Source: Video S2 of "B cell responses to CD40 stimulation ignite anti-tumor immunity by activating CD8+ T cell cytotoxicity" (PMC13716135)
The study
The authors treat tumor-bearing mice with a CD40 agonist antibody or an isotype control, and study how B cells from the tumor-draining lymph nodes affect CD8+ T cells.

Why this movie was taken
It belongs to a live-imaging co-culture assay. Mouse splenic CD8+ T cells, stimulated with anti-CD3, were cultured for 48 h with B cells from isotype- or CD40 agonist-treated mice, re-isolated, stained with CFSE (green, a dye marking the added T cells) and put on adherent KPB25Luv mouse mammary tumor cells, which carry no stated dye. The caption does not give the condition; from the file order this is probably the CD40 agonist arm, but that is unsure. Single panel, brightfield (grey) plus green fluorescence, spinning disk confocal, 60X objective. The printed clock runs 00:00 to 12:40, read as hours:minutes; 20 frames, so about 40 min apart if evenly spaced. Scale bar 10 µm.

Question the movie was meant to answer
What happens to the tumor cells, in shape and over time, when these CD8+ T cells are present?

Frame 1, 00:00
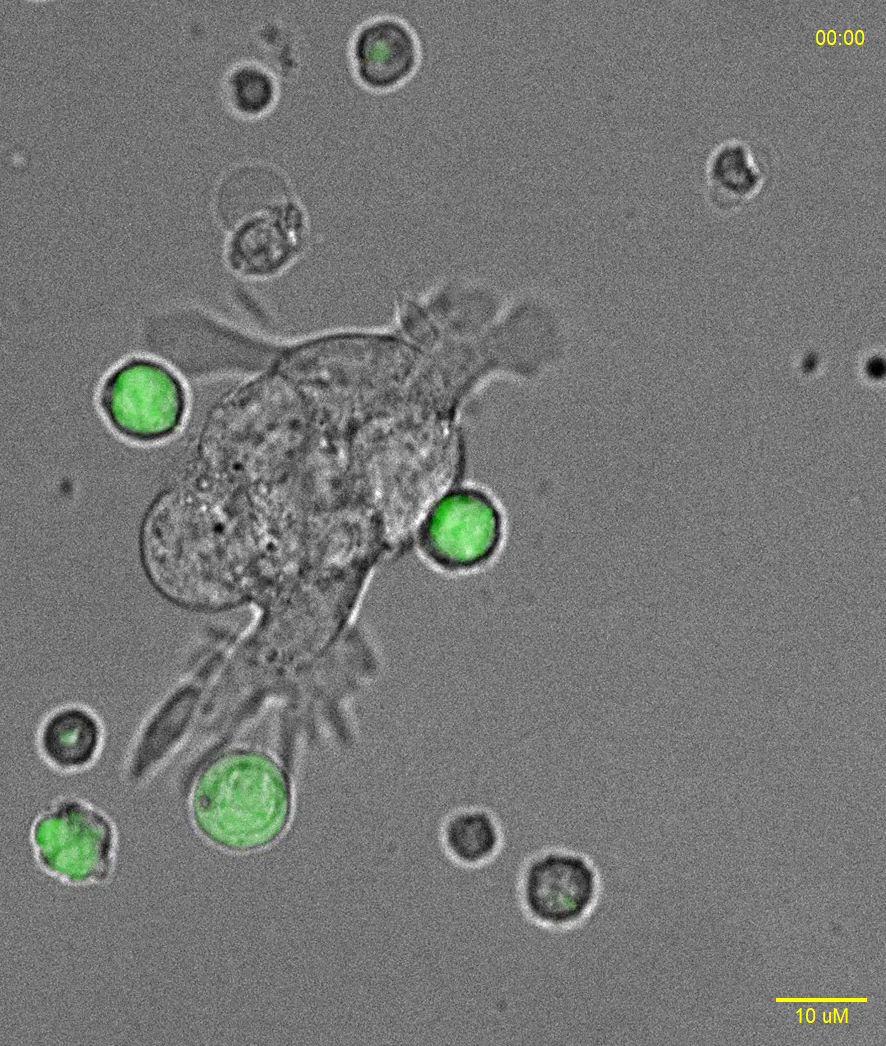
A small island of adherent KPB25Luv mammary tumor cells is facing polyclonal CD8+ T cells that were activated through CD3 and conditioned by B cells. An armed CD8+ T cell normally kills by forming a synapse on its target and releasing perforin and granzymes, or through Fas ligand, while its cytokines can act on neighbors without contact. Because these T cells were not selected for tumor antigen, how many can recognize this target is unknown. The experiment asks whether the tumor cells stay spread or round up, bleb and lyse.

For now the tumor cells look alive and attached: several bodies are packed together with smooth, continuous borders, and they anchor to the substrate through thin, fan-like lamellae and finger-like extensions at both ends. The smooth bulge on one flank could be a loosely attached cell or a large protrusion.

One CFSE-bright, round T cell, about 8 µm wide, abuts the island, but a still image cannot show whether a synapse has formed. Another lies beside a lamella. A larger, paler CFSE-positive cell near the lower extensions may be swollen, and a lobed one is probably apoptotic. The small, dim cells, one with a clear membrane blister, are probably dying lymphocytes or carried-over B cells.

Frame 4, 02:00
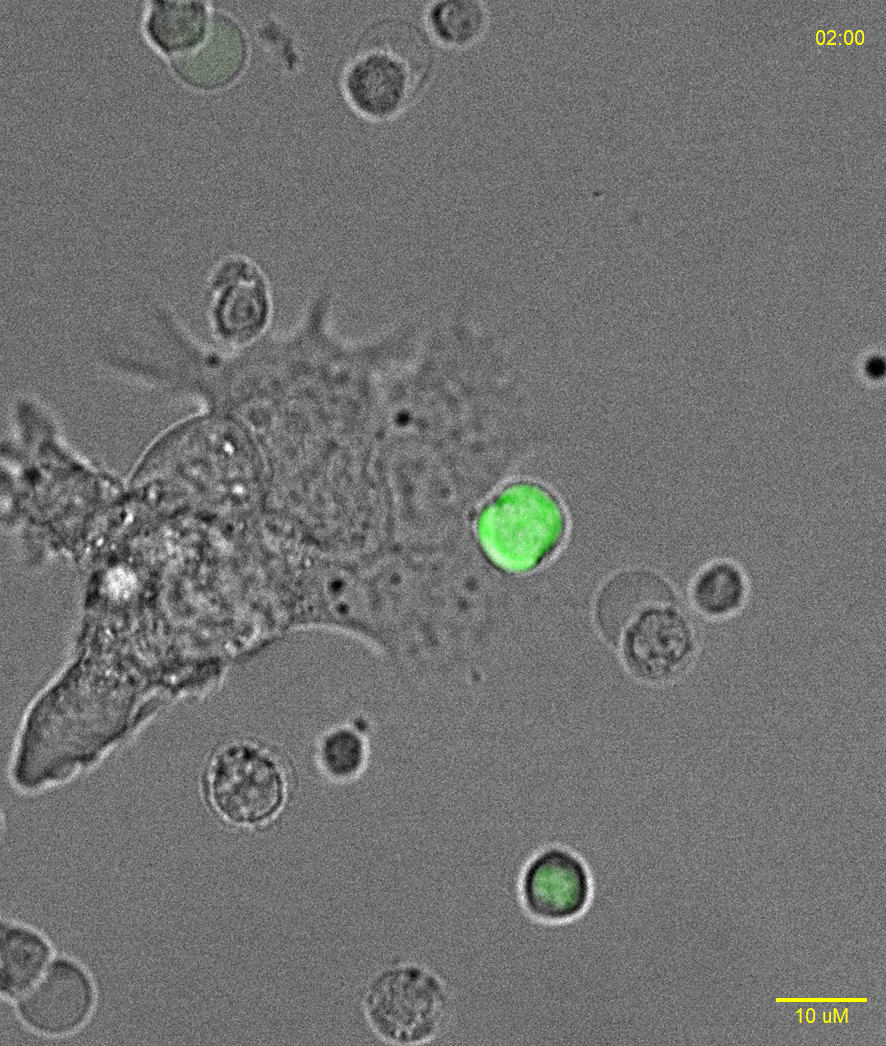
The tumor cells are remodeling and, most likely, still alive: they keep pulling on the substrate and extending new protrusions. The flank bulge gave way within 40 minutes to ruffled extensions, so a mobile part of the island is likelier than a loosely attached cell. A raised, refractile body then rounded up there and shrank to a bright spot by 02:00; it could be a rounding tumor cell or a cell lying on top.

The biggest change came after 01:20, when the side facing the T cell flattened into a broad, thin sheet. Its taut concave margin and spikes favor actin-driven spreading, but its faint outer edge leaves early loss of cell contents possible.

A CFSE-bright T cell, probably the same one, stayed against this side until at least 01:20 and now sits at the sheet's edge. Such lasting contact fits a synapse or simple adhesion, with no clear kill yet. Meanwhile, some added T cells are probably dying. The swollen CFSE-positive cell kept its width of about 11 µm but lost almost half its signal by 00:40, while a bright T cell nearby did not dim; a leaking membrane would do this. Other labeled cells carry large blisters that still hold dye, so cytoplasm has flowed into them.

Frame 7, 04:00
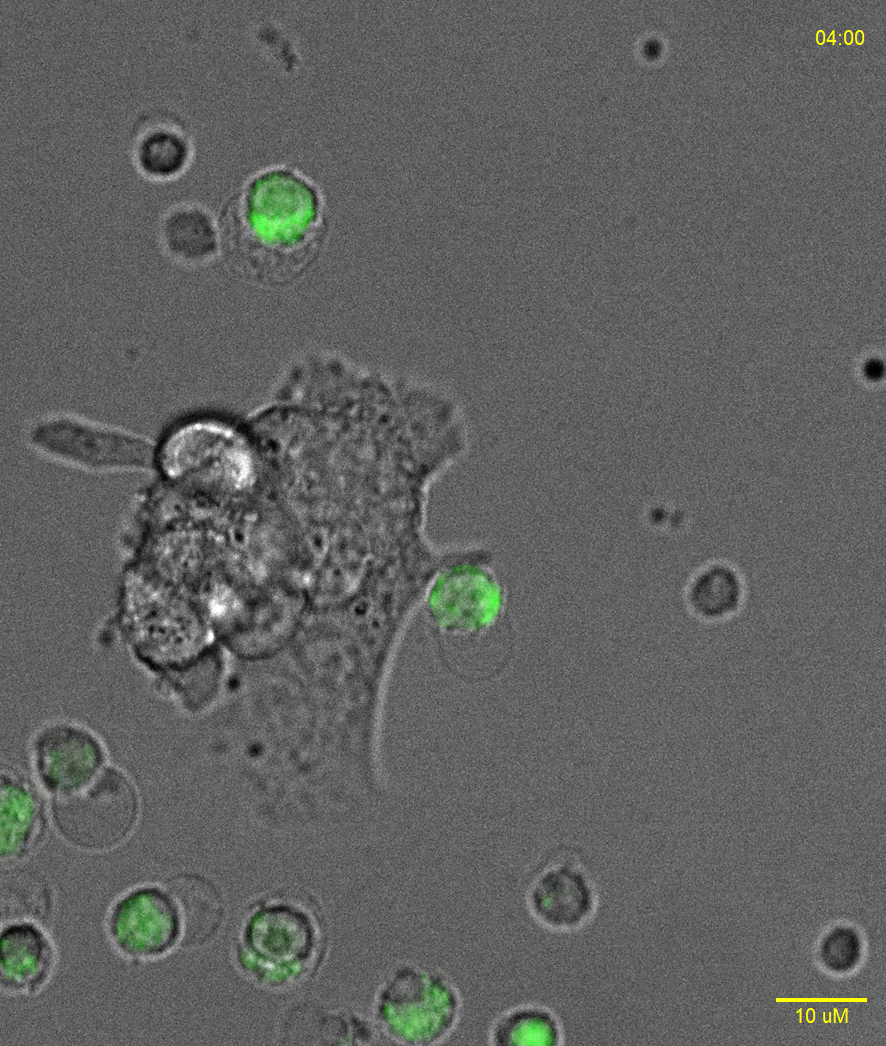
The tumor island is splitting into two behaviors. Its thick, packed part is losing its hold on the substrate: the long lower extension narrowed, turned knobbly and shrank to a stump, while the bodies drew into a compact, refractile mass. Actomyosin contraction with weakened adhesion would do this, as in early injury or ordinary rounding. A small round cell about 6 µm wide, the size of a lymphocyte, had settled in the notch of this mass by 03:20. The larger shiny dome there by 04:00 could be a rounding tumor cell, a large bleb or a cell lying on top. A new rod-like protrusion argues against complete collapse.

The thin cell facing the T cell narrowed into a taut wedge by 02:40, then spread along a new side. This working cytoskeleton weakens the earlier idea that it was leaking.

The T cell at its edge, probably the same one, swelled to about 11 µm by 02:40, its dye-filled cytoplasm bulging beside a paler round body that is probably the nucleus. It then collapsed to about 8 µm, granular and with a clear blister, so it probably took in water and lost membrane integrity while still at the tumor edge. No cell showed CFSE at 03:20, and a stationary cell unlabeled since 00:40 was strongly labeled at 04:00, so detection changed and brightness cannot be compared across this gap. Some presumed B cells are probably T cells.

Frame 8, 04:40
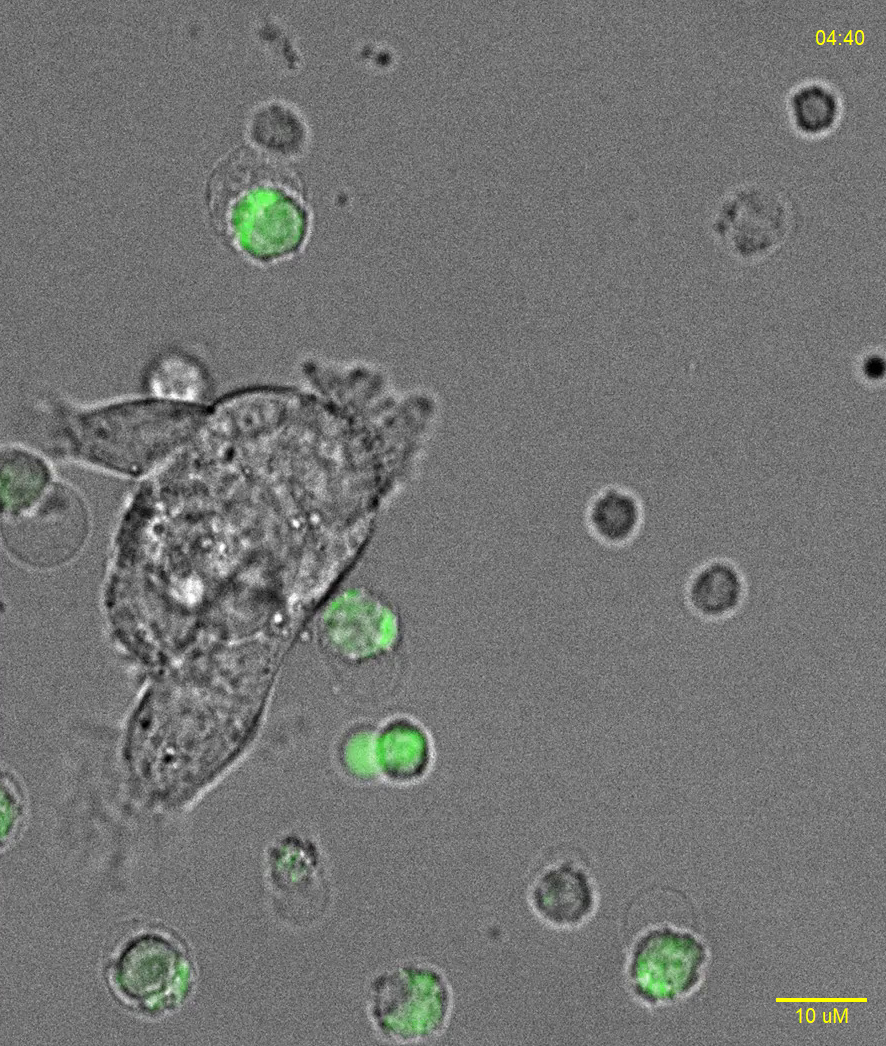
The tumor island has pulled in its thin sheet and reorganized into a thicker, elongated body that is still attached. Over 40 minutes the sheet was withdrawn, leaving knobbly, finger-like remnants at the upper end and a taut, continuous edge facing the T cell. Actomyosin contraction with release of adhesions would do this; ruptured cells would more likely leave a slack, pale ghost.

The packed part, meanwhile, has flattened, the rod-like protrusion has broadened into a fan, and a thick lobe now extends from the lower end, so the earlier loss of hold was at least partly reversible. The shiny dome is gone from the mass. The refractile body now at the base of the fan is about 6 µm wide and lies within 2 µm of where the small round cell sat at 03:20, so it is probably a lymphocyte resting on the tumor edge rather than a tumor bleb. It shows no CFSE here, so its type is open.

The blistered T cell, probably the same one, shifted about 12 µm with the retreating edge, suggesting it is tethered. Its CFSE is patchy, with a cap facing away from the tumor. Nearby, another CFSE-bright cell has a dye-filled bulge, probably a cytoplasmic bleb, unlike the clear blisters. No tumor-cell lysis is evident.

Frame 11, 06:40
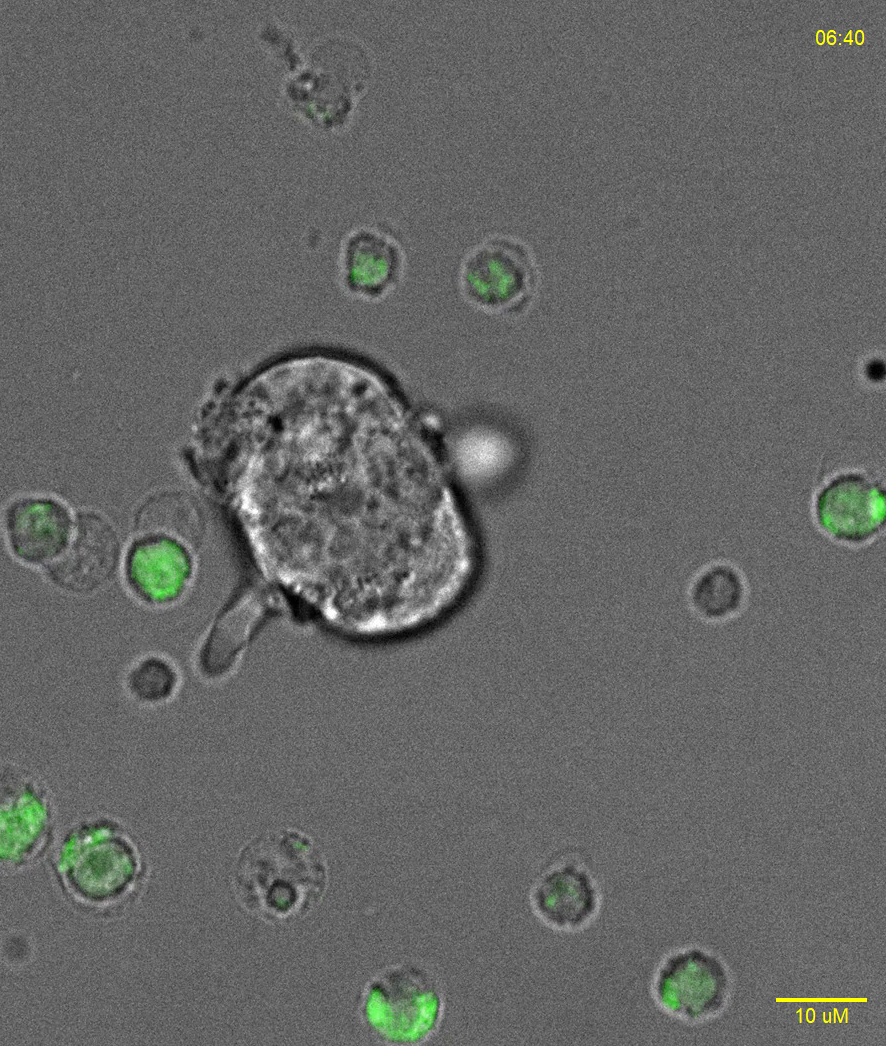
The tumor island is rounding up as a whole: its cells have lost most of their grip on the substrate and contracted into one compact body. The lower lobe went first, reduced to a neck with a round bulb by 05:20; the fan then shrank to a knob by 06:00, and by 06:40 the roughly 50 µm long island was an ovoid about 26 by 32 µm. Actomyosin tension overcoming adhesion, with cell-cell contacts holding, would explain this, and its refractile, continuous border argues against lysis. Early apoptosis, cytokine stress and reversible, imaging-related detachment all remain possible. A new smooth tube at the lower end may be a bleb or a retraction remnant.

T cells were touching the island while it let go. The small round cell at the base of the fan now shows patchy CFSE at 05:20 and 06:00 and has moved only about 4 µm since 03:20, so one T cell probably stayed there for over two hours; it was gone by 06:40. The blistered T cell had left the opposite edge by 05:20, and a granular, fragmenting body about 16 µm away is probably its remnant. Contact killing is therefore possible but unproven, because touching alone does not show delivery of a hit; soluble factors could contribute. A refractile body about 8-9 µm wide, without visible CFSE, appeared on that edge at 05:20 and rode above focus; it may be a bleb or a loosely held cell.

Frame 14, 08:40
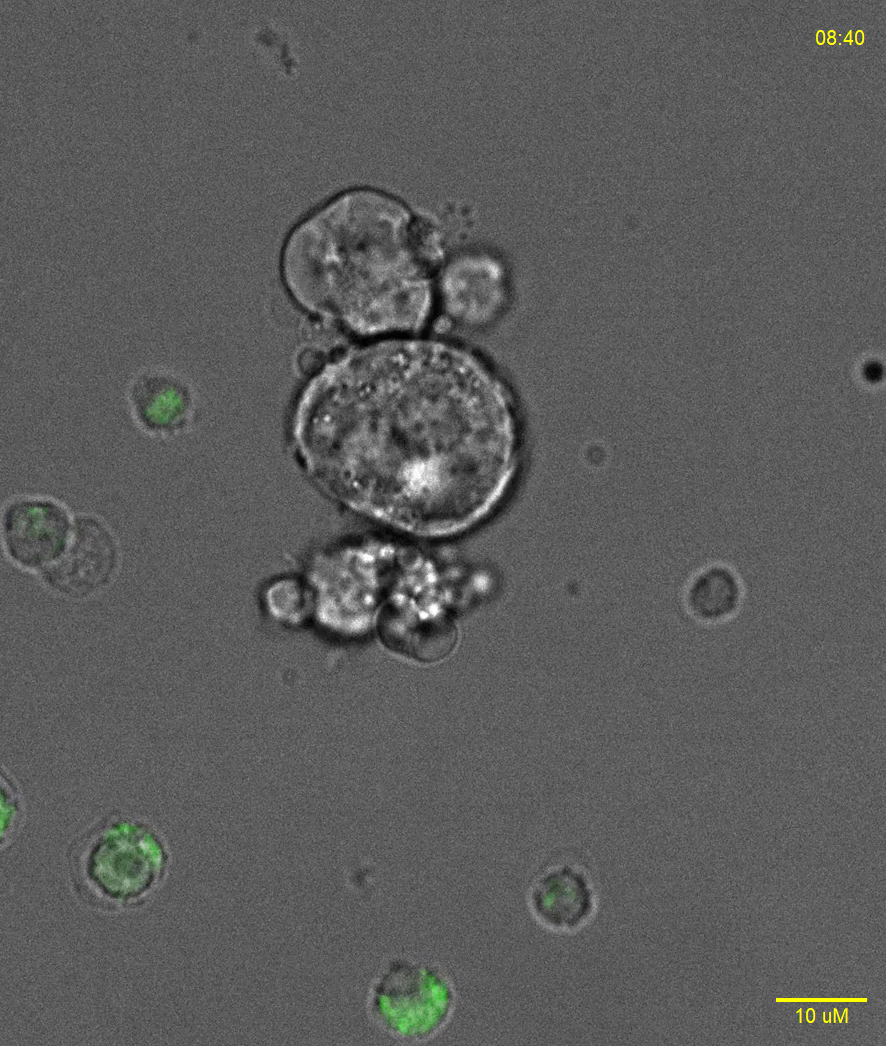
The tumor island is breaking up, and at least one of its cells is probably dying by apoptosis. By 07:20 membrane blebs had erupted from its lower end, and by 08:40 this had become a refractile, granular cluster with attached vesicles. Caspase-driven actomyosin contraction, squeezing fluid cytoplasm through weakened cortex, would produce this, which makes simple reversible detachment less likely.

On the upper flank, a swollen body with clear periphery and dense core appeared by 07:20, probably the earlier out-of-focus refractile body, with small vesicles lining the edge beside it. Larger blebs occupied the upper side by 08:00 and a smooth, lobed body about 16 µm wide by 08:40, so blebs may have merged or a cell resealed. The central body flattened and paled, then rounded to about 24 µm with a continuous edge; it may still be intact, but its viability is unclear.

A CFSE-bright T cell abutted the island at 08:00 and was gone by 08:40. Blebbing preceded that contact, so it cannot be the trigger. The CFSE-positive cell that touched the upper edge until 06:00 is a better candidate: blebs appeared within 80 minutes of that contact, and in antigen-specific killing of melanoma cells death followed first binding by 1.8 ± 1.5 h (PMC8410835). Soluble factors or culture stress remain possible.

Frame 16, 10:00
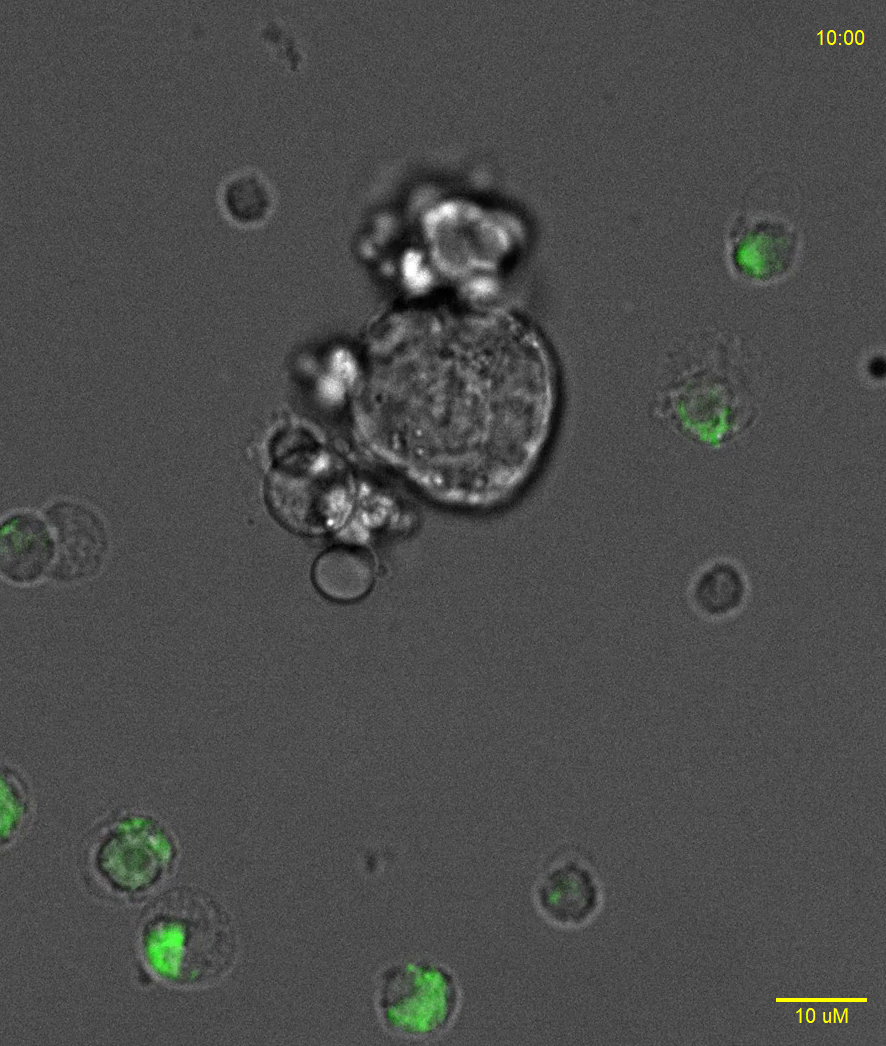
The apoptosis-like breakup has probably claimed a second tumor cell. The upper lobed body, smooth at 08:40, contracted into a brighter, bilobed mass above focus by 09:20 and was a refractile cluster of blebs and fragments by 10:00. That sequence weakens the idea that it had resealed and recovered.

The lower remnant has progressed from granular blebbing to swollen vesicles, including a smooth, almost empty sphere about 7 µm wide. This is probably a bleb or apoptotic body taking in water as its membrane fails, an early step toward secondary necrosis.

The central body keeps its size, about 22 to 24 µm, its continuous border and its granular contents, so lysis is not evident, though it remains rounded and may hold more than one cell. It shifted about 6 µm while the fragments changed position around it, suggesting weak anchorage.

No CFSE-positive T cell touches the tumor cluster in these frames, and several are blistered or ragged and probably dying. Delayed death from earlier hits, soluble factors or culture stress all remain possible.

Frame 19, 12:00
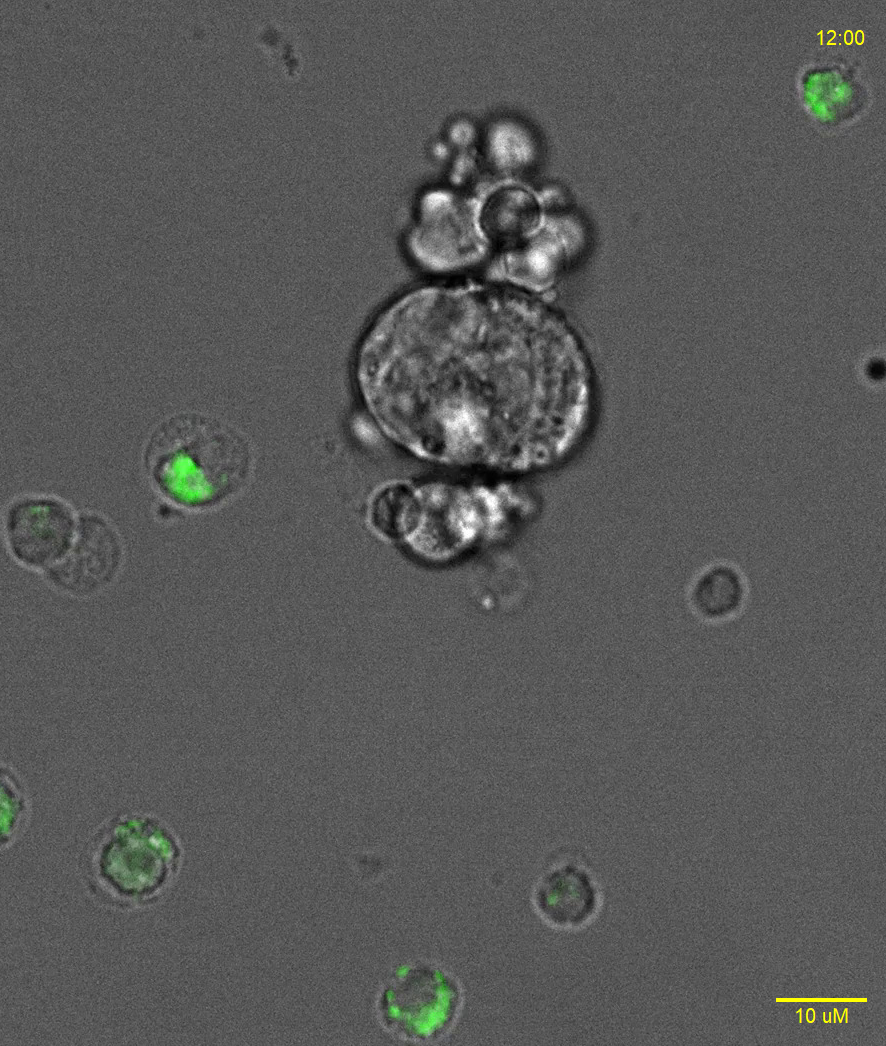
The tumor island remains a bounded central body among degrading dead material, and whether that body is still active is uncertain. It showed small bumps on its outer flank by 10:40 and a granular, scalloped lobe about 4-5 µm wide by 11:20; by 12:00 its border was smooth again and it had changed from round to an ovoid of about 26 by 20 µm. A living cell could push out and retract such a lobe with its actomyosin cortex, but apoptotic blebbing uses the same machinery (PMC8087448). The body may also have rolled: a bright spot moved from its edge toward its middle between 10:40 and 11:20, so the lobe could simply have turned into and out of view. Curved internal boundaries weakly support more than one cell.

The nearly empty sphere faded to a ghost by 10:40, consistent with membrane failure, though it may have left focus. The upper fragments resolved into smooth, rounded vesicles, probably apoptotic bodies.

One blistered CFSE-positive cell travelled about 50 µm by 11:20, then stopped short of the tumor. Its unchanged form suggests passive drift rather than crawling. No T cell visibly contacts the tumor.

